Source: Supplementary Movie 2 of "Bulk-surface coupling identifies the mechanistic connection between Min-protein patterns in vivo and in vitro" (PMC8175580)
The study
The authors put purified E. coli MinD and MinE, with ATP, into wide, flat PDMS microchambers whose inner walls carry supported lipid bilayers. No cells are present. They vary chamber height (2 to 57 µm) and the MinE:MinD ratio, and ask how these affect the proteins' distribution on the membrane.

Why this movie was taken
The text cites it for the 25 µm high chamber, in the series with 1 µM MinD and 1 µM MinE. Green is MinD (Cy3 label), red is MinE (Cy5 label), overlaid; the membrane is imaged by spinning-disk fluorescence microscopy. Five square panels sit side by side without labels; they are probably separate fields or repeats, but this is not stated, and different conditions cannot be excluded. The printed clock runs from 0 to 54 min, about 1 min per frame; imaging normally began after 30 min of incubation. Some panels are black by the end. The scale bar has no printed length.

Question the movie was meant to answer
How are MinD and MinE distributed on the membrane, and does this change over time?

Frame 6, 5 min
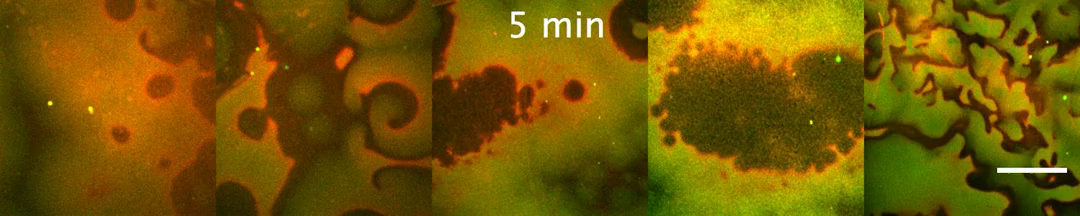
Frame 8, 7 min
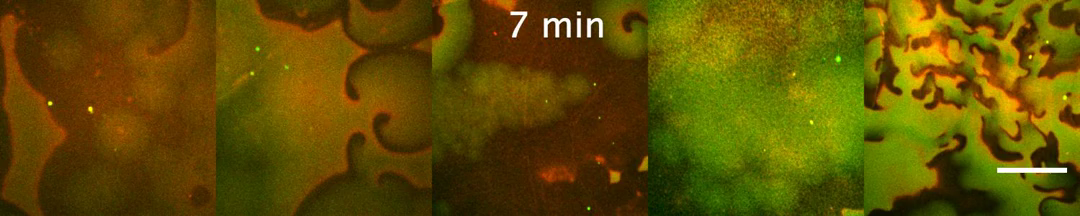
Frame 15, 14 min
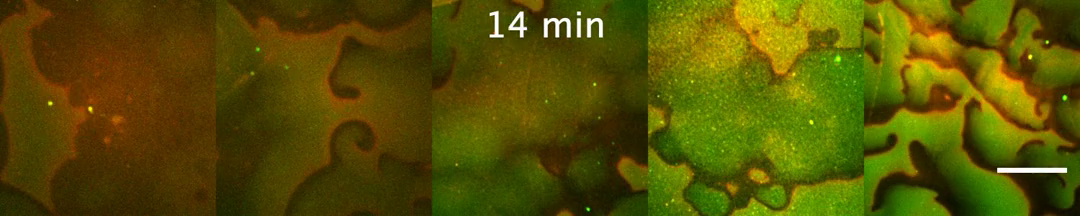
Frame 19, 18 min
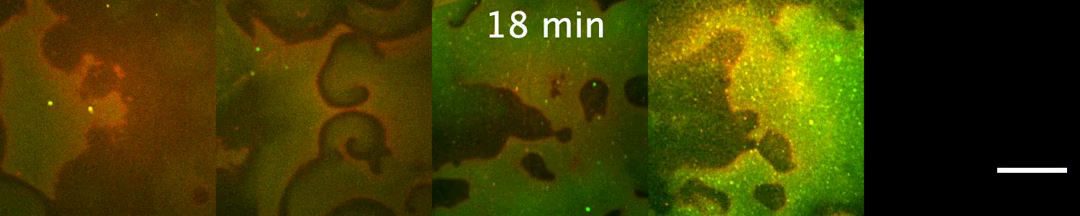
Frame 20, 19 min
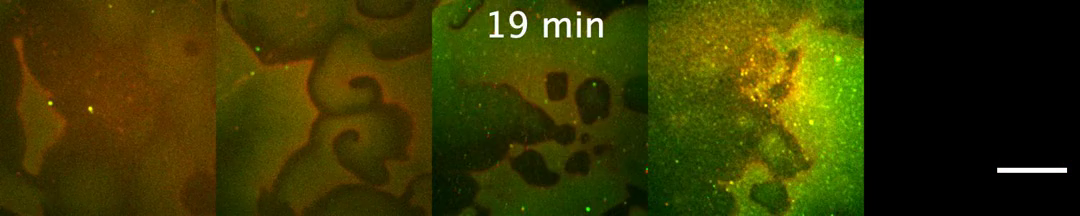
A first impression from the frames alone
The same membrane switches between wide bare holes and thin-gapped slow fronts. Frames show: at 1 and 5 min, holes have dark interiors and within a minute clear nearly all the membrane. At 12-16 min, the edge retreats slowly, an island shrinking over about 3 min, and MinD-rich membrane refills right behind it, leaving only a thin dark line. At 18-19 min, wider bare areas return with dark or hazy interiors. Inference: one field moves between a relaxation-like collective release and a front with almost no refractory gap, then back. The notes saw the short gap but not that front speed falls with it and that the switch reverses. This could mean two coexisting modes, or that the available MinE or MinD in the bulk depends on how much other membrane is covered.

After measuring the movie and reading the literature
Min protein patterns often slow during filming
In one field of a 25 µm chamber, the stripping of Min proteins off the membrane went once from fast, near-synchronous clearing to slow fronts trailed by a thin bare line; the bare area later widened, but the fast clearing was not seen to return before the recording ended, and 10 of 16 usable fields in the paper's movies slow down with time.

Limits first: one field, one episode, the final cycle cut off, and no bulk or opposite-wall signal. Cause is therefore untested.

MinD covers the membrane until MinE, concentrated at the rim of covered areas, strips it off; MinD then returns. In panel 4's first two cycles nearly the whole field is released within two or three frames through many merging holes. In the third, release is spread over frames 11-17. The edge falls from 32-49 px/min (frames 3, 4, 6) to 4-7 px/min (frames 13-17), at all six threshold settings, and the bare band from roughly 16-46 px to 4-6 px. Frame 7, late in a fast cycle, gives only 6-9 px/min, and early speeds are apparent because holes form between frames.

The return is not shown. In frames 19-20 the band is partly wider, but the edge moves at only 6-11 px/min; MinD simply returns more slowly. The panel then ends with much of the field bare. Nor is the thin gap mainly a shorter bare time: recovery two frames after release is 0.65 in both the second and third cycles, though one frame after it is somewhat faster in the third.

Is it ageing? Ten of 16 usable fields in Movies 1, 2 and 13 slow with time, most clearly the 15 µm fields, and six do not, among them panel 5, the 57 µm field and both ratio-2 fields. Slowing is thus common but not universal, and I draw no rule for height. Low-MinE fields show thin outlines from the start, which suggests a falling effective MinE:MinD ratio. But the display ratio falls in fields that do not slow, stays flat in two that do, and recovers in the 15 µm field while slowing continues; just ahead of the edge in panel 4 it does not follow speed. MinE loss is therefore one possibility beside ATP loss, light damage and aggregation. Panel 3 slowed too, with a moderately narrowed gap.

The paper prints frame 14 of this field as a large-scale oscillation (Supplementary Fig. 9C), a slowing kymograph at 15 µm (Fig. 1C), and simulated two-way intermittency (Supplementary Fig. 7), which keeps reversible switching open. Mode change with time is known in droplets (PMC9177070). What is left as new is small: a single-field coupling of slower fronts to a thinner gap, and a count of slowing across fields. A longer recording with both walls, bulk signal and late MinE or ATP addition would decide.

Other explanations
1) Reversible switching between coexisting modes, about 17%. For: the paper finds multistability at 25 µm, ratio 1 and simulated intermittency at 18 µm, with continual two-way transitions; the band partly widens in frames 18-20. Against: speed stays low, and the simulated transitions are between in-phase/anti-phase types that this movie cannot show. Not testable on this short record.
2) Bulk supply set by coverage elsewhere, about 10%. For: vertical exchange is the paper's mechanism; anti-phase coupling peaks near 26 µm in other fields. Against: nothing here; the needed bulk and opposite-wall data are absent.
3) Phase waves, about 8% as a full account. For: arrival order is kept between cycles (Spearman 0.76, 0.71, then 0.42); the paper describes them. Against: cycle 2-3 intervals range from 5 to 10 min within the field, so the spread grows from 3 to 7 frames in one cycle.
4) Missed frames or aliasing, about 5% for the slow fronts. Frames 12-17 advance smoothly. Early cycles are undersampled at 1 min, so their true speed is not known.
5) Focus or display change: puncta sharpen after about frame 10 and brightness shifts; six thresholds give the same speeds, so it does not explain the edge motion.

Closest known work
Nearest opened: PMC9177070 (passages). Same: Min waves in droplets change mode with time (pulsing, standing, travelling), depending on MinE:MinD and reaction rates, with hysteresis. Different: droplets, other modes; the passages read give no front speed or bare-gap width. Left as new: one field in a flat chamber where a large drop in front speed comes with a thin gap, and a count of slowing across fields.
PMC8175580 (source, opened in passages): same recording; prints the thin-gap frame as a still and a slowing kymograph at 15 µm without comment.
Ivanov and Mizuuchi 2010: not opened; not found by title. Known only from the authors' reply that homogeneous oscillations there turned into travelling waves after a few cycles.
Abstract only: PMC9883515 (flow and MinE:MinD set direction), PMC8155659 (MinD affinity alters modes).

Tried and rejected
Needed tests that cannot be run: bulk signal, opposite wall, fresh MinE/ATP, finer sampling, later frames of panel 4.
Run on review: (a) interval without my 3 min detector floor: 57 µm and ratio-2 fields still do not slow, and 6 µm ratio 1 in Movie 1 does, which I had not counted; the late 3-to-4 min rise of the ratio-2 fields in a check is not confirmed. It gives no period for several short or slow fields, where only the event detector speaks (panels 3, 5; four Movie 13 fields). (b) Six thresholds for edge speed, three for band width: result holds. (c) Duplicates: Movie 13 row 3 column 5 = panel 4; Movie 1 25 µm = panel 2. Panel 3 was not in the duplicate test. The script stopped before the short ratio-0.5 fields; a check has them, too short to judge.
Rejected: splice as cause of slow fronts; gap width as a measure of bare time. Corrected from my first version: panel 3 did narrow, to 11-17 px in frames 15-17 from 34-46 in frame 3, but not to panel 4's 4-6 px; the 57 µm contrast and the MinE account are weakened.

